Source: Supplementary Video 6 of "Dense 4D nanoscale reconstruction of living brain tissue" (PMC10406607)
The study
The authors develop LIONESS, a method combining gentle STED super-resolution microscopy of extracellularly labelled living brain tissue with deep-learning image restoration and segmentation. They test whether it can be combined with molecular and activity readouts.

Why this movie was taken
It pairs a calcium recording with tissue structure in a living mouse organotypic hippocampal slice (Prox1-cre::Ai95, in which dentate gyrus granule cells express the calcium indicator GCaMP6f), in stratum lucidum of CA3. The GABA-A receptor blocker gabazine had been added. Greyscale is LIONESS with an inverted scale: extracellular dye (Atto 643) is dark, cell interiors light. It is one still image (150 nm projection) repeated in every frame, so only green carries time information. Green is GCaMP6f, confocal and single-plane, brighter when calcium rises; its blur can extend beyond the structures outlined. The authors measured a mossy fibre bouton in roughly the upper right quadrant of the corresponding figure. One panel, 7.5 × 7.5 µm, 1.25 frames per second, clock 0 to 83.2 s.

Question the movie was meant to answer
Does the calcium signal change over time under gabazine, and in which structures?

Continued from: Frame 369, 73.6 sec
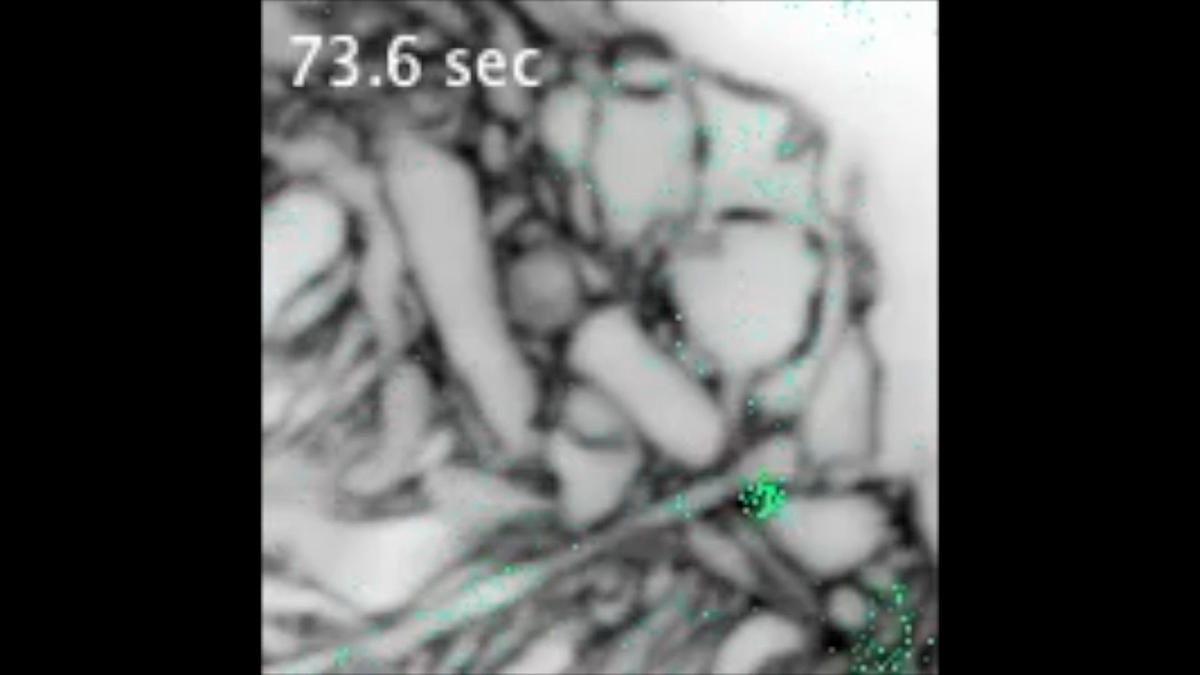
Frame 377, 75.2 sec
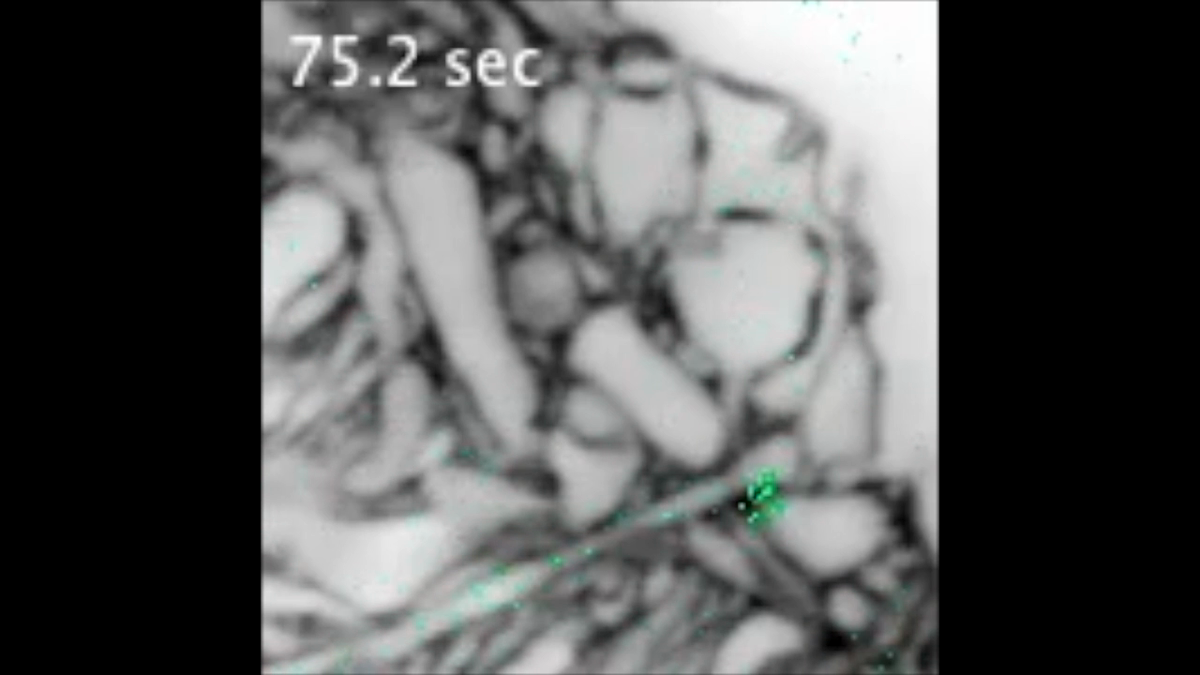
The granule-cell axons have completed recovery from the third burst, about 2.4 s after its brightest sample. GCaMP6f in the mossy fibre bouton falls to a few weak points in the upper corner profile by 74.4 s and is at resting flicker by 75.2 s, with the strip and lower profile also nearly empty. Calcium extrusion has thus restored the visible baseline after all three bursts, with no rebound or sign of sustained firing.

The opposite lower corner, which held the most leftover signal, loses nearly all of it between 73.6 and 74.4 s. Its clearance therefore lags the bouton's by no more than about a sample, so a larger initial response remains as plausible as weaker buffering or pumping.

The shaft's wider stretch keeps its resting patch while the boutons empty, again fitting resting indicator. The compact spot looks sparser at 75.2 s, but similar dips reversed before and this one comes after the burst's decay, so it need not reflect calcium.

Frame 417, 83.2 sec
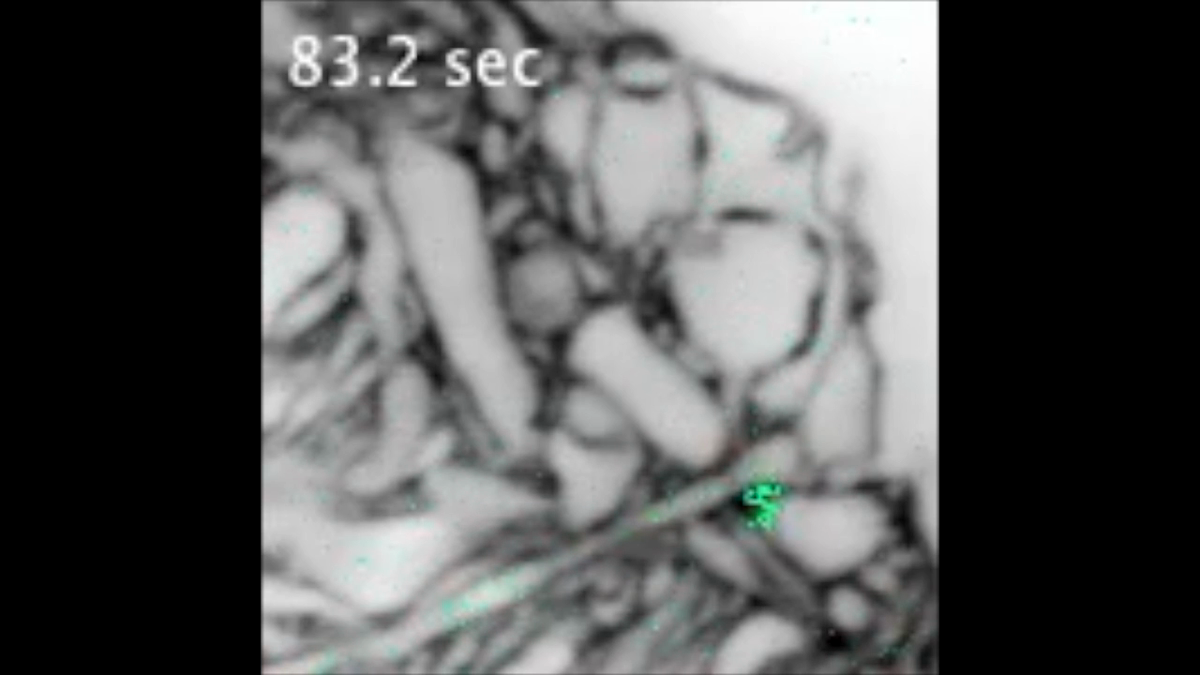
The granule-cell axons stay at rest for the last 8 s, ending the recording about 10 s after the third burst began. In every 0.8 s sample, GCaMP6f shows only resting flicker in the mossy fibre bouton, in the opposite lower corner and in the profiles beside the shaft, so no after-discharge is visible.

Under gabazine, then, calcium does change over time here: three brief rises, 24 and 34.4 s apart, return to rest with no visible build-up. The bouton curving around the probable CA3 spine responds each time, together with other granule-cell profiles, as expected if disinhibition lets occasional excitation recruit several axons. Without a recording before gabazine, this movie alone cannot show that the drug caused these bursts.

The shaft keeps its resting patch. The compact spot ends nearly a fifth dimmer than it began, a slow decline unrelated to the bursts that could be bleaching or slight drift, while the bouton's resting signal has not changed; its source remains unresolved.

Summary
Mossy fibres, the axons of dentate granule cells, carry spikes to large boutons contacting thorny spines on CA3 dendrites. Spikes normally open calcium channels there, triggering glutamate release. In this slice, with GABA-A receptors blocked by gabazine, the labelled axons were mostly silent, with three brief interruptions. GCaMP6f reported calcium rises starting at 14.4, 38.4 and 72.8 s, in a bouton curving around a probable unlabelled spine and perhaps a second one, in a large pale profile beside the shaft on the bouton's side, in a pale profile beyond the long process, and in the opposite lower corner beyond the shaft. After the second and third bursts, the bouton kept only about 3-15% of its rise 0.8 s after the brightest sample. This fits one spike or a short cluster per axon, then clearance by buffers and pumps; calcium after one spike in mossy fibre boutons decays with a time constant of about 0.5 s elsewhere (PMC7685170). At 14.4-15.2 s the upper bouton and a separate profile at the same height appeared one sample late, probably because the tissue rose midway through a top-to-bottom scan. Intervals of 24 and 34.4 s suggest irregular bursting, perhaps whenever enough excitation coincided, and no visible calcium built up. The probable mossy fibre shaft and a compact bright spot did not follow the bursts beyond what blur from their surroundings could add.

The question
Yes, calcium changes over time under gabazine. The clearest responder is the mossy fibre bouton: its upper corner profile, the strip beside the large rounded profile and the lower profile rise at 14.4-15.2, 38.4 and 72.8 s, and are near rest at 16.0, 40.0 and 75.2 s. Every sample between the bursts and their brief tails is at rest. The opposite lower corner and the pale profiles respond too, but single-plane blur makes their ownership less certain. The movie answers the timing clearly and the structures partly. It cannot by itself show that gabazine caused the events, because there is no recording before the drug, nor measure calcium in unlabelled CA3 spines. A wider companion recording in the dentate gyrus from the same study shows no visible rise before gabazine and several brief, widespread, irregular rises afterwards, which supports a role for the drug.

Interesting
Separated profiles brighten together in all three events, within one 0.8 s scan once scan timing is allowed for. They may belong to several granule cells recruited together, or to branches of one axon. The opposite lower corner kept about 25-40% of its rise after 0.8 s, against about 4-7% in the large pale profile beside the shaft, so the responders may differ in clearance or response size. I am confident in the co-activation but not in its cause. Volumetric tracing with faster calcium imaging, plus blocking glutamate receptors, would test this.

The wider stretch of the probable mossy fibre shaft holds resting GCaMP6f signal but brightens no more than the tissue around it. Either its axon did not join, or shaft calcium entry is too small to detect. I am unsure. Stimulating that axon, or imaging voltage, while recording its shaft and boutons would distinguish these.

The compact spot stays bright between bursts, beside a dye-filled gap, and dims slowly by nearly a fifth. Any rise with the bursts is small enough to be blur from the bouton. It may be autofluorescent material, an indicator-rich structure or chronically raised calcium. That it is not driven mainly by the bursts is fairly secure, its identity not. Imaging an unlabelled slice, checking its emission spectrum and chelating calcium would help.

